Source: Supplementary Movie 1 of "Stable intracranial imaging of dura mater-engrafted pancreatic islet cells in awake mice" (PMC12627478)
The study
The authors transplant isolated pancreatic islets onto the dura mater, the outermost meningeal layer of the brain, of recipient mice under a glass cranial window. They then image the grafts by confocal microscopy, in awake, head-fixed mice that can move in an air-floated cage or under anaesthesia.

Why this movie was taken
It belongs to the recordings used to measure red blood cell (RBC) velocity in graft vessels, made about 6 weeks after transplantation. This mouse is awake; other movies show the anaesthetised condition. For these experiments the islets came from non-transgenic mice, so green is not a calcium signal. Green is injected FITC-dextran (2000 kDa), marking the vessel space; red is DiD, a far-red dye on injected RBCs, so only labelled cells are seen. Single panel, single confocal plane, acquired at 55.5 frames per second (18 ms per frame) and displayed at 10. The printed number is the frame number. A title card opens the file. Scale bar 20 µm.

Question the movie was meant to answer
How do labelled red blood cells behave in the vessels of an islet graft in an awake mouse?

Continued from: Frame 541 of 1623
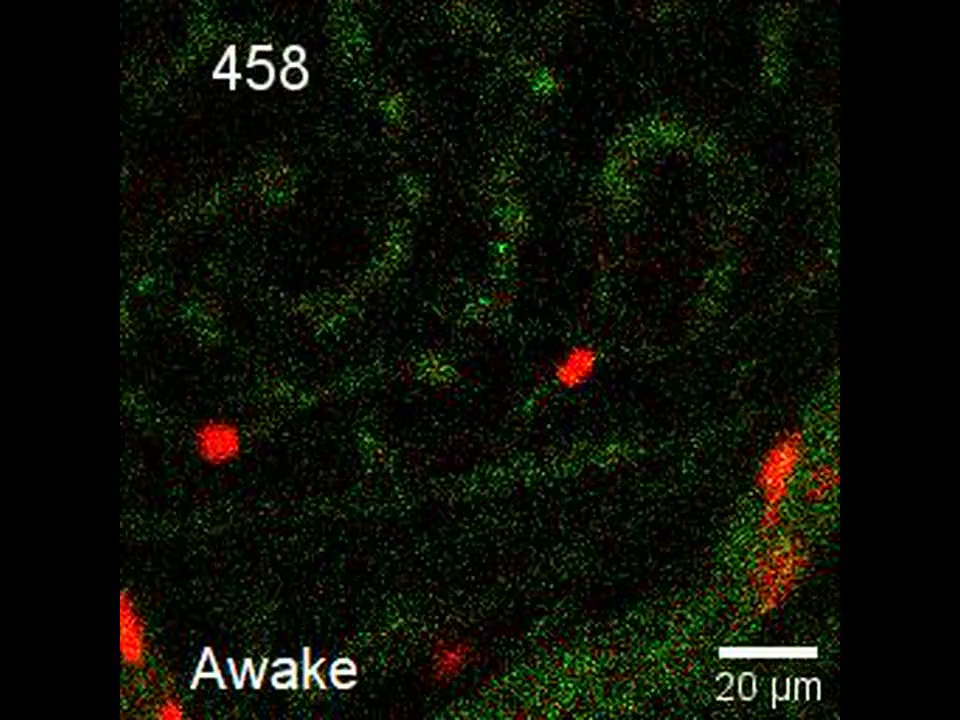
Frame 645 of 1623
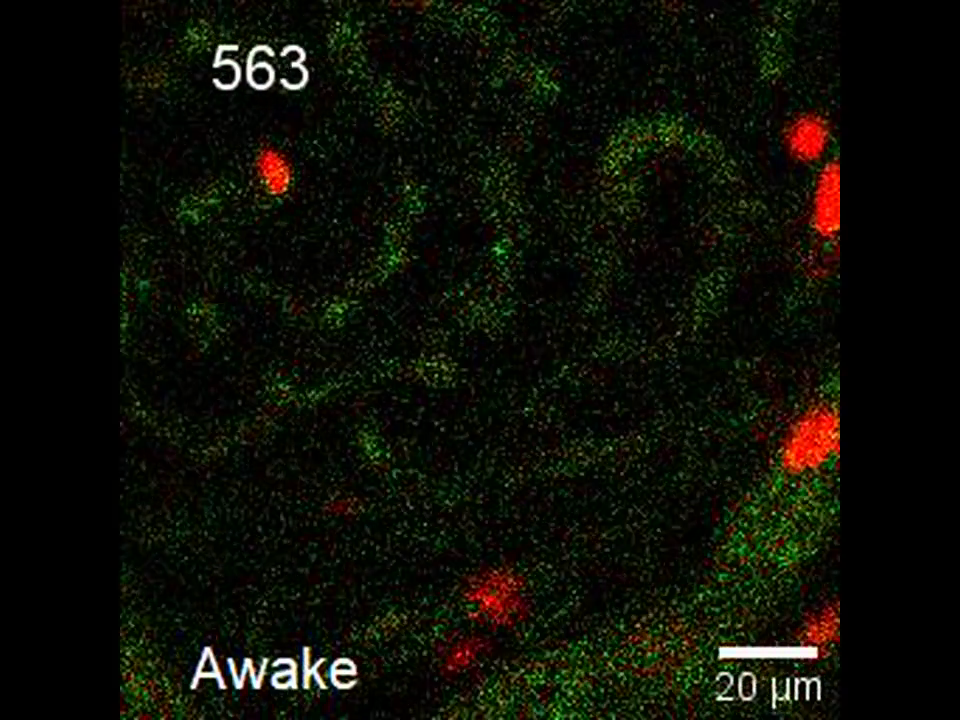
Over about 1.9 s the graft's vessels stay perfused with no clear change in calibre, and the fastest small-vessel traffic is along the rim. There, single DiD-labelled red cells cross most of the field in two or three 54 ms steps, about 39–43 µm each (0.7–0.8 mm/s), always away from the broad vessel. Cells seen on this path about 0.3 s apart are therefore different cells, even when their spacing looks like slow progress.

In the capillary beside the winding loop, one cell enters from depth and passes along its limb within about 0.1 s (0.4 mm/s). About 0.7 s later a second cell comes into focus at the same end but, unlike the first, does not move on: it keeps its position for the last four images, nearly 0.2 s. That may be the start of a hold-up.

The arch's inner limb, crown and outer shoulder carry cells in turn, and the central capillary carries others past the FITC-bright speck.

The faint body, now followed for about 10 s, has crept about 5 µm in all. A diffuse cell passes some 14 µm away, again suggesting that traffic continues nearby.

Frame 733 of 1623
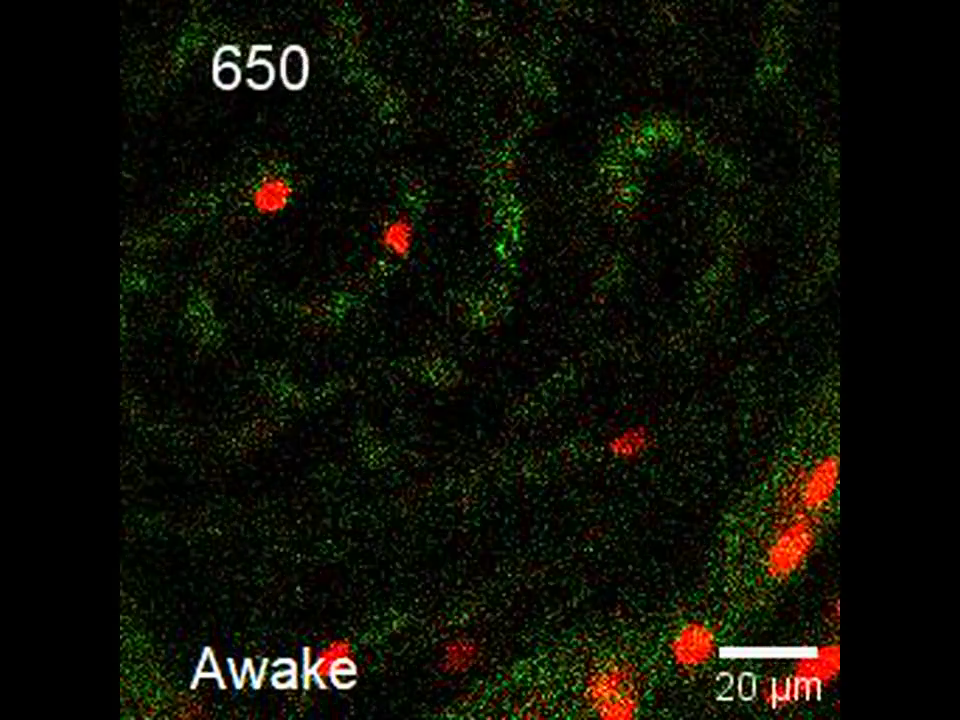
One red cell in the graft has stalled. A DiD-labelled cell at the end of the capillary beside the winding loop keeps the same position and slanted shape in every image for about 1.5 s of this interval. Other cells clear this spot within one to three images. It then shifts slightly, rounds up and begins to move into the limb. Continuous presence makes replacement by a second cell unlikely. The capillary's dextran stays visible ahead of it, so the lumen has not collapsed. An unlabelled leukocyte or a narrow turn could be the cause; brief stalls are known in awake mouse brain capillaries (PMC12340613).

The hold-up is local. Cells round the neighbouring loop at about 0.4 mm/s, others run toward the arch's outer shoulder, and traffic along the rim continues away from the broad vessel at about 0.7 mm/s. The broad vessel goes from almost empty to a group of cells.

The faint body has now been followed for nearly 12 s and has largely stopped creeping. Dextran shows no clear calibre change.

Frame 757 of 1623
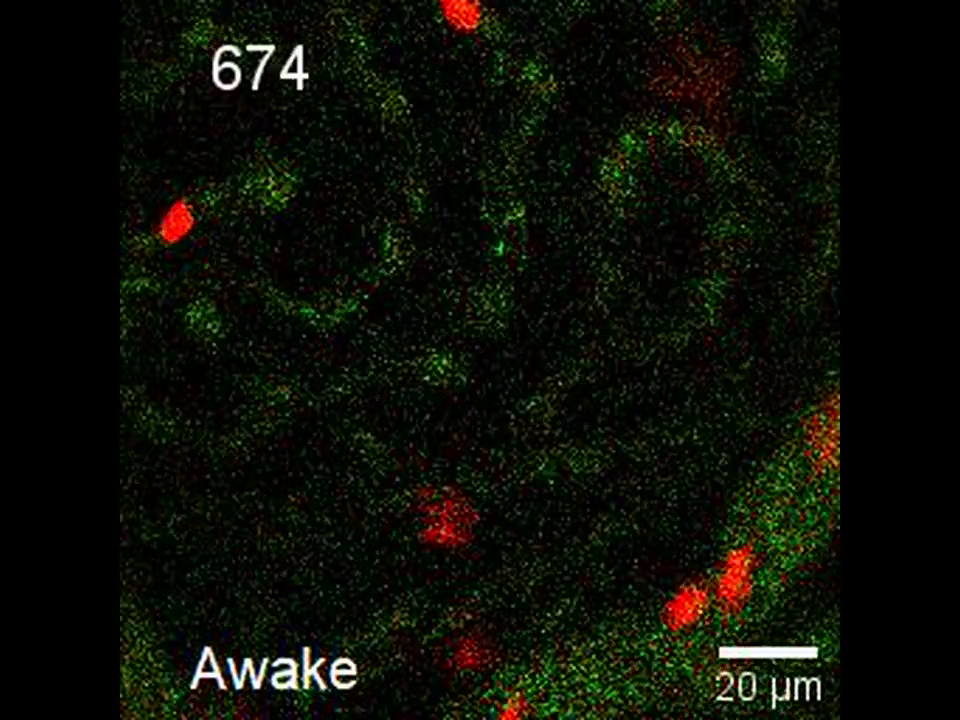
The stalled red cell is released, but leaves in jerks. It advances roughly 15 µm in 54 ms (about 0.3 mm/s), pauses for nearly 0.3 s partway along the limb, then creeps about 4 µm in 0.11 s (0.04 mm/s), continuing away from where it lodged. It is present in every image, so this is one cell. A narrowing, or a slow or obstructed cell ahead of it, could make it stop and start; the movie shows neither.

A neighbouring path moves freely. A DiD-labelled cell at the base of the arch's inner limb is followed 54 ms later by an elongated form on the outer crown, two cells end to end or one stretched by the bend. One more step on, a cell lies in the branch beyond the outer shoulder. This is inner-to-outer flow at about 0.55–0.6 mm/s.

The broad vessel exchanges its labelled cells too quickly to match them. A compact FITC-bright body about 6 µm wide appears in it in a single look, perhaps a leukocyte that took up dextran, or a dextran aggregate. The faint body is unchanged at about 12 s.

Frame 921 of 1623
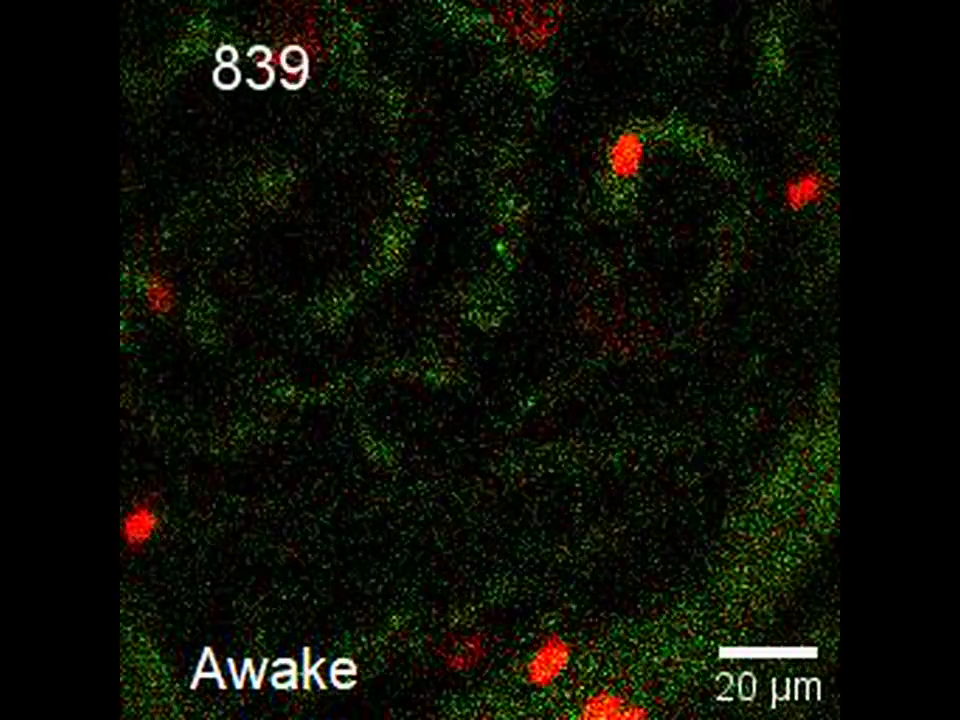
The brief hold-up beside the winding loop has cleared and that route carries red cells again. The released DiD-labelled cell accelerates along the limb and is gone within about 0.16 s. After roughly 0.75 s without labelled traffic, further cells pass through in one or two images each, so whatever obstructed it was transient.

The other routes never stopped. Along the rim, at least ten cells cross the field away from the broad vessel at about 0.7 mm/s. The arch and the central capillary also stay open, and a cell on the arch's inner shoulder is replaced by one on the branch beyond the outer shoulder, as inner-to-outer flow predicts. Cells caught on it about 0.5 s apart are therefore different ones.

The broad dural vessel varies between almost none and several labelled cells. A FITC-bright speck about 2 µm wide stays fixed in the graft's central capillary, perhaps dextran stuck to the wall or taken up by a resident cell; its steadiness also indicates little tissue motion. The faint DiD body remains, now at about 15 s, about 5 µm from where it began but with little further movement.

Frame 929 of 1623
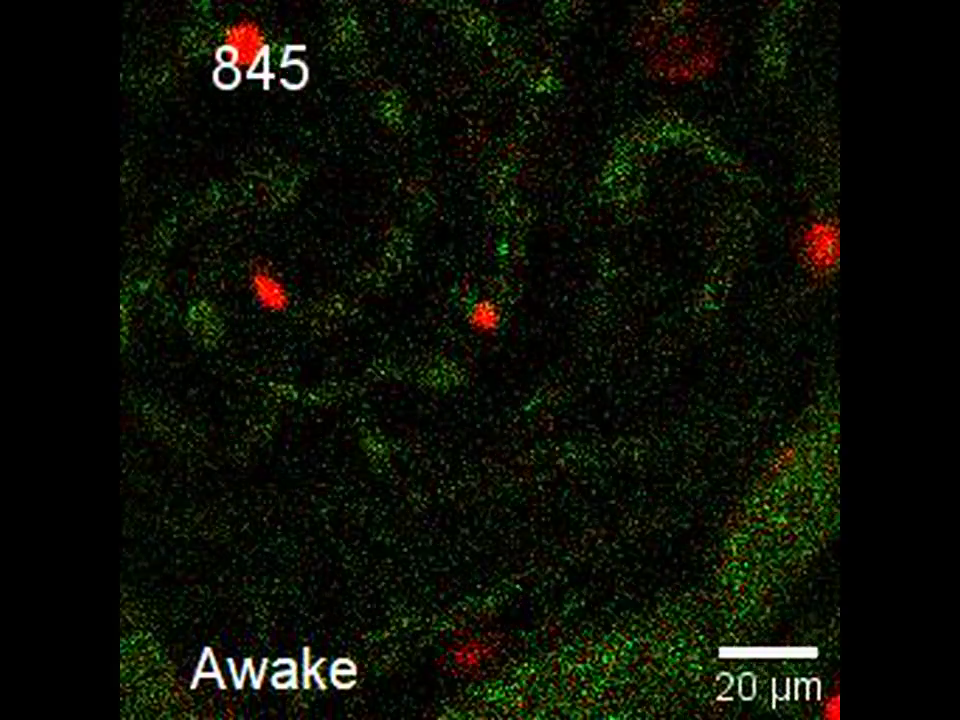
Red cells in the graft's smaller vessels are moving at different speeds over these 0.11 s. Beside the winding loops, a DiD-labelled cell advances about 9 µm and then 13 µm toward the graft's interior, giving roughly 0.17–0.25 mm/s in a straight line. Its heading matches the one-way traffic round this loop, and its brightening suggests that it rose into the confocal plane. At the graft's edge another cell shifts some 7 µm in 54 ms, a similar or slower pace.

At the foot of the central capillary, a diffuse cell sharpens just below the fixed FITC-bright speck, probably climbing in depth before it enters the straight part.

The arch is much faster. The cell on its inner shoulder is gone 54 ms later, and a bright cell lies on the branch beyond the outer shoulder. If it is the same one, it travelled about 50 µm, close to 1 mm/s, which explains why the crown and outer shoulder look empty between.

The broad dural vessel goes from a group of labelled cells to almost none, while the faint body stays put.

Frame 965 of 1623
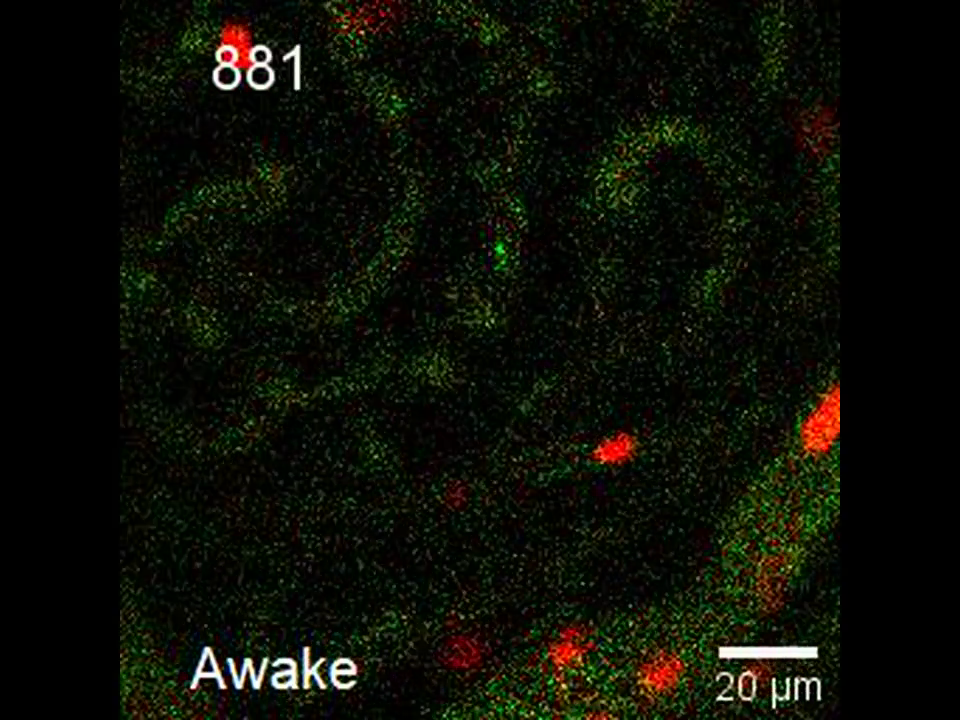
Two red cells cross the arched capillary in quick succession, both from inner to outer limb. A diffuse DiD-labelled cell rises into focus at the base of the inner limb and is replaced 54 ms later by a faint cell at the outer shoulder, about 43 µm on (0.8 mm/s). Within another 54 ms a second cell is on the crown, and one step later a cell lies far along the branch beyond the shoulder. The crown cell comes too late to be the first one climbing slowly. Single-file transit here takes about a tenth of a second.

In the central capillary, a cell below the fixed FITC-bright speck climbs past it over about 0.16 s, in steps of roughly 7, 21 and 16 µm (0.1–0.4 mm/s). The speck therefore does not block the lumen. Another cell rounds the winding loop and leaves the plane near this capillary.

The broad dural vessel goes from sparse labelled cells to several, again probably chance arrival. The faint body persists at nearly 16 s with little further movement.

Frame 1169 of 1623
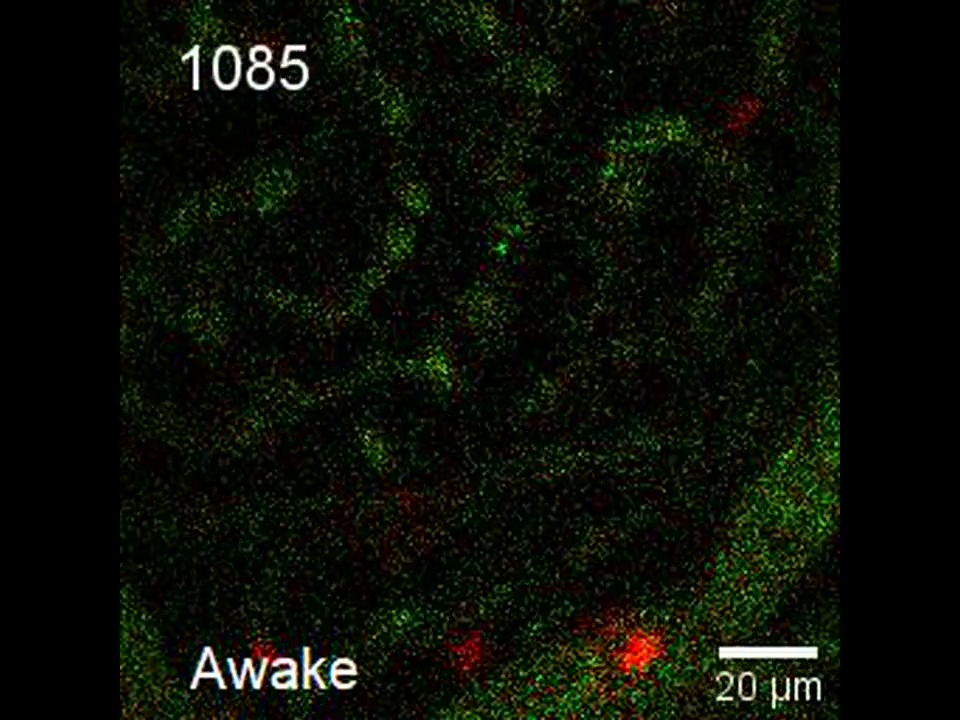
Flow through the graft stays steady for another 3.7 s. Each route keeps its own direction: cells climb the central capillary, round the winding loop, run along the rim away from the broad vessel at about 0.65 mm/s, and follow the capillary beneath the arch toward its outer shoulder at about 0.35 mm/s.

The arch is busy again. One red cell bends into a thin crescent around the crown, and 54 ms later a cell lies on the branch beyond the outer shoulder, so single-file, inner-to-outer passage includes marked deformation. The cell below the outer shoulder at that moment keeps nearly the same place while the crescent moves off. It therefore belongs to the separate vessel that surfaces there and is not ahead of the crescent in the same lumen. In later looks, the FITC-dextran in the winding loop breaks into short beads, probably plasma gaps between unlabelled red cells, though a noisy signal could mimic them.

In the broad dural vessel two elongated cells lie end to end near the inner margin, and labelled cells then become sparse. A labelled cell passes about 12 µm from the faint body, which remains at 19.5 s, largely stationary after its earlier 5 µm creep.

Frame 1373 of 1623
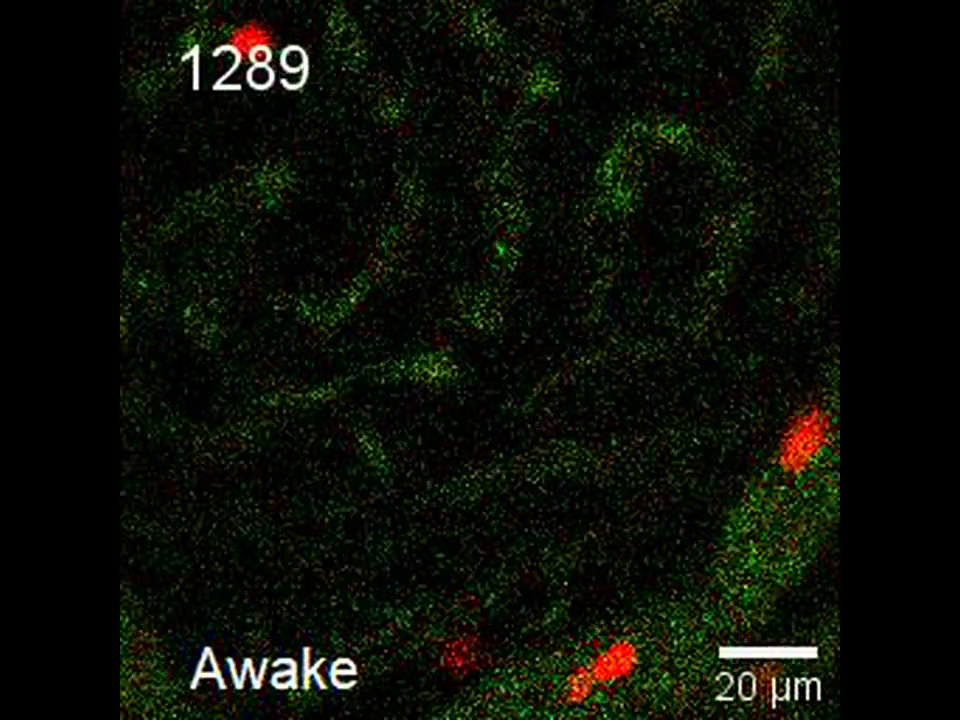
Perfusion of the graft stays steady for another 3.7 s, and two vessels between the arch and the broad vessel prove busy. Along the rim, single DiD-labelled cells run away from the broad vessel at about 0.7 mm/s. Just inside it, cells follow the capillary beneath the arch toward the arch's outer shoulder at about 0.4 mm/s. The two streams run in nearly opposite directions within some 20–40 µm of each other. Their lumens look faint in any one image, but red cells keep to the same paths, so the weak FITC signal there doesn't mean an avascular gap.

Two labelled cells about 15 µm apart lie just beyond the arch's outer shoulder, where the arch and the capillary from beneath it come together. Cells arrive at this meeting point from both, then leave by the branch above or toward the graft's edge. The winding loop's dextran looks more continuous again, so the earlier beads were not lasting breaks, fitting either passing unlabelled cells or noise.

The broad dural vessel varies between none and about three labelled cells in these looks, ending with two in close file. The faint body persists at about 23 s.

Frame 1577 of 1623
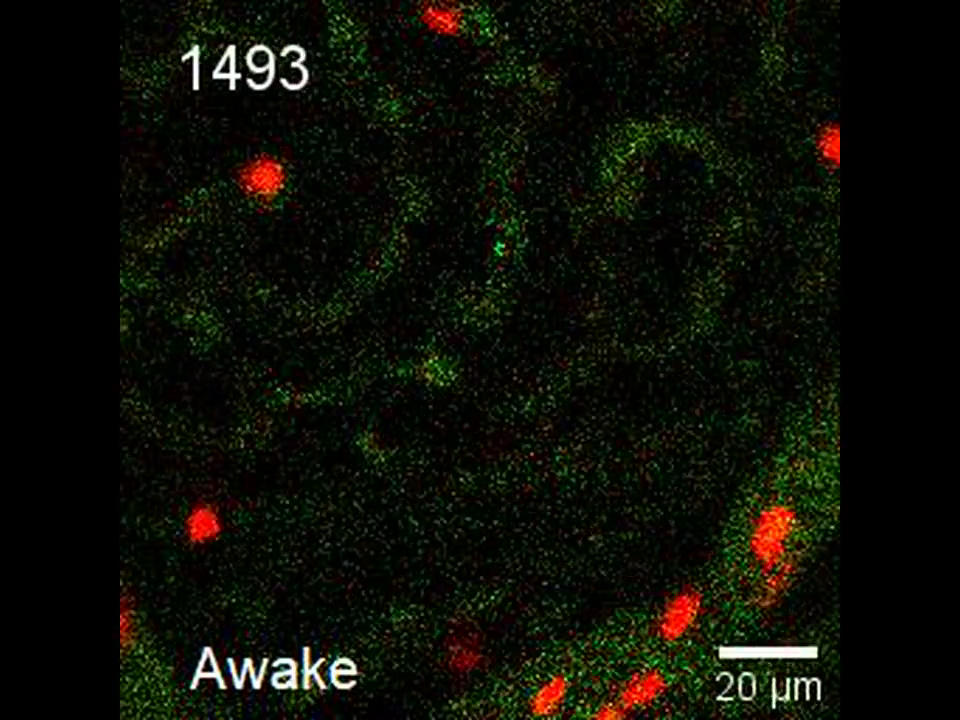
The graft's three-dimensional capillary network stays perfused for another 3.7 s, with no clear change in FITC-dextran vessel course or calibre. In the central capillary, DiD-labelled red cells climb past the fixed FITC-bright speck more than once, slowly at first, in steps of about 5–15 µm per 54 ms (0.1–0.3 mm/s), again showing that it does not block the lumen. A broad, diffuse red cell appears twice, about 2.4 s apart, in the dim tissue below the loops and is absent between, suggesting repeated traffic in a vessel out of the confocal plane.

In the capillary beside the winding loop, cells seen at nearly the same spot 0.6 s apart are separate passages with clear gaps between them, so the earlier stall does not recur. Along the rim, a cell runs about 46 µm per step away from the broad vessel, near 0.9 mm/s.

The broad dural vessel passes from one or two cells, through a blurred cluster, to at least five, some apparently abreast. Its width allows parallel files that the capillaries probably cannot accommodate. The faint body persists at about 27 s, with only small shifts now.

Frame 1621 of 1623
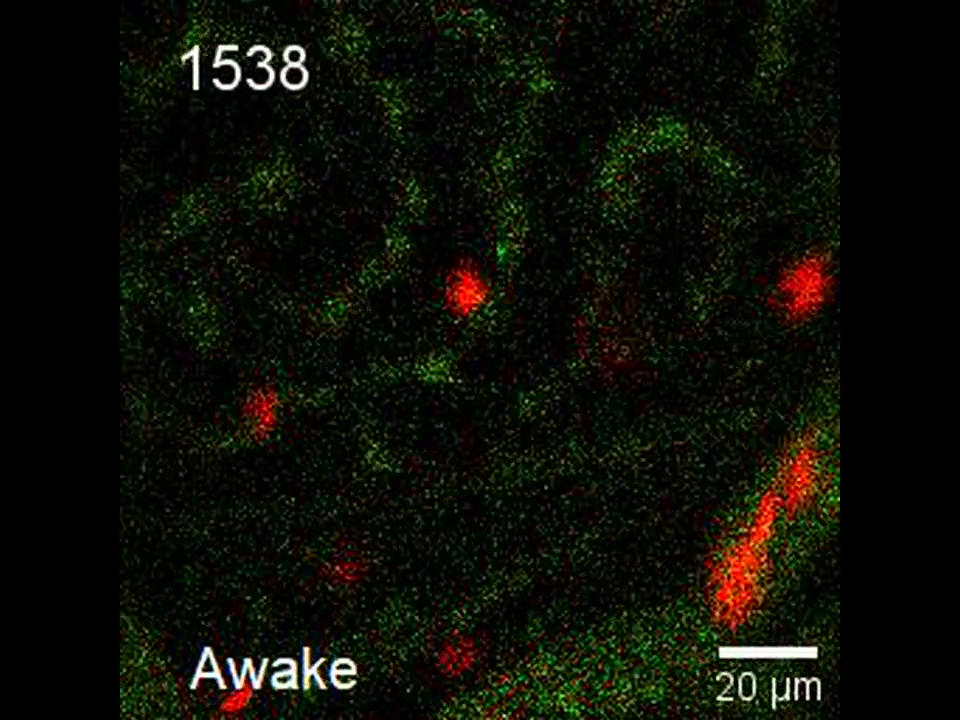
The graft stays perfused over this last 0.8 s, and its vessels refill with red cells rather than holding them. In the capillary beside the winding loop, a DiD-labelled cell leaves along the limb within one step. Another surfaces at its end about 0.3 s after the first was there and leaves the same way, a follower and not a hold-up.

In the central capillary, one cell climbs from its foot past the FITC-bright speck over about 0.16 s, and as it leaves, a new cell appears at the foot. Seen in isolated looks, one cell above and then one below could suggest reversal; the steps between show only upward, single-file succession. The arch again passes a cell from inner limb to outer shoulder in one step, and a rim cell runs about 40 µm per step (0.74 mm/s).

The broad dural vessel alternates between runs of labelled cells and sparse moments, ending with a bright file nearly 40 µm long, probably several cells nose to tail.

The faint body outside the graft outlasts the movie at nearly 28 s, its identity open. Overall, single-file capillary traffic is continuous and one-way in each vessel, with one clear stall.

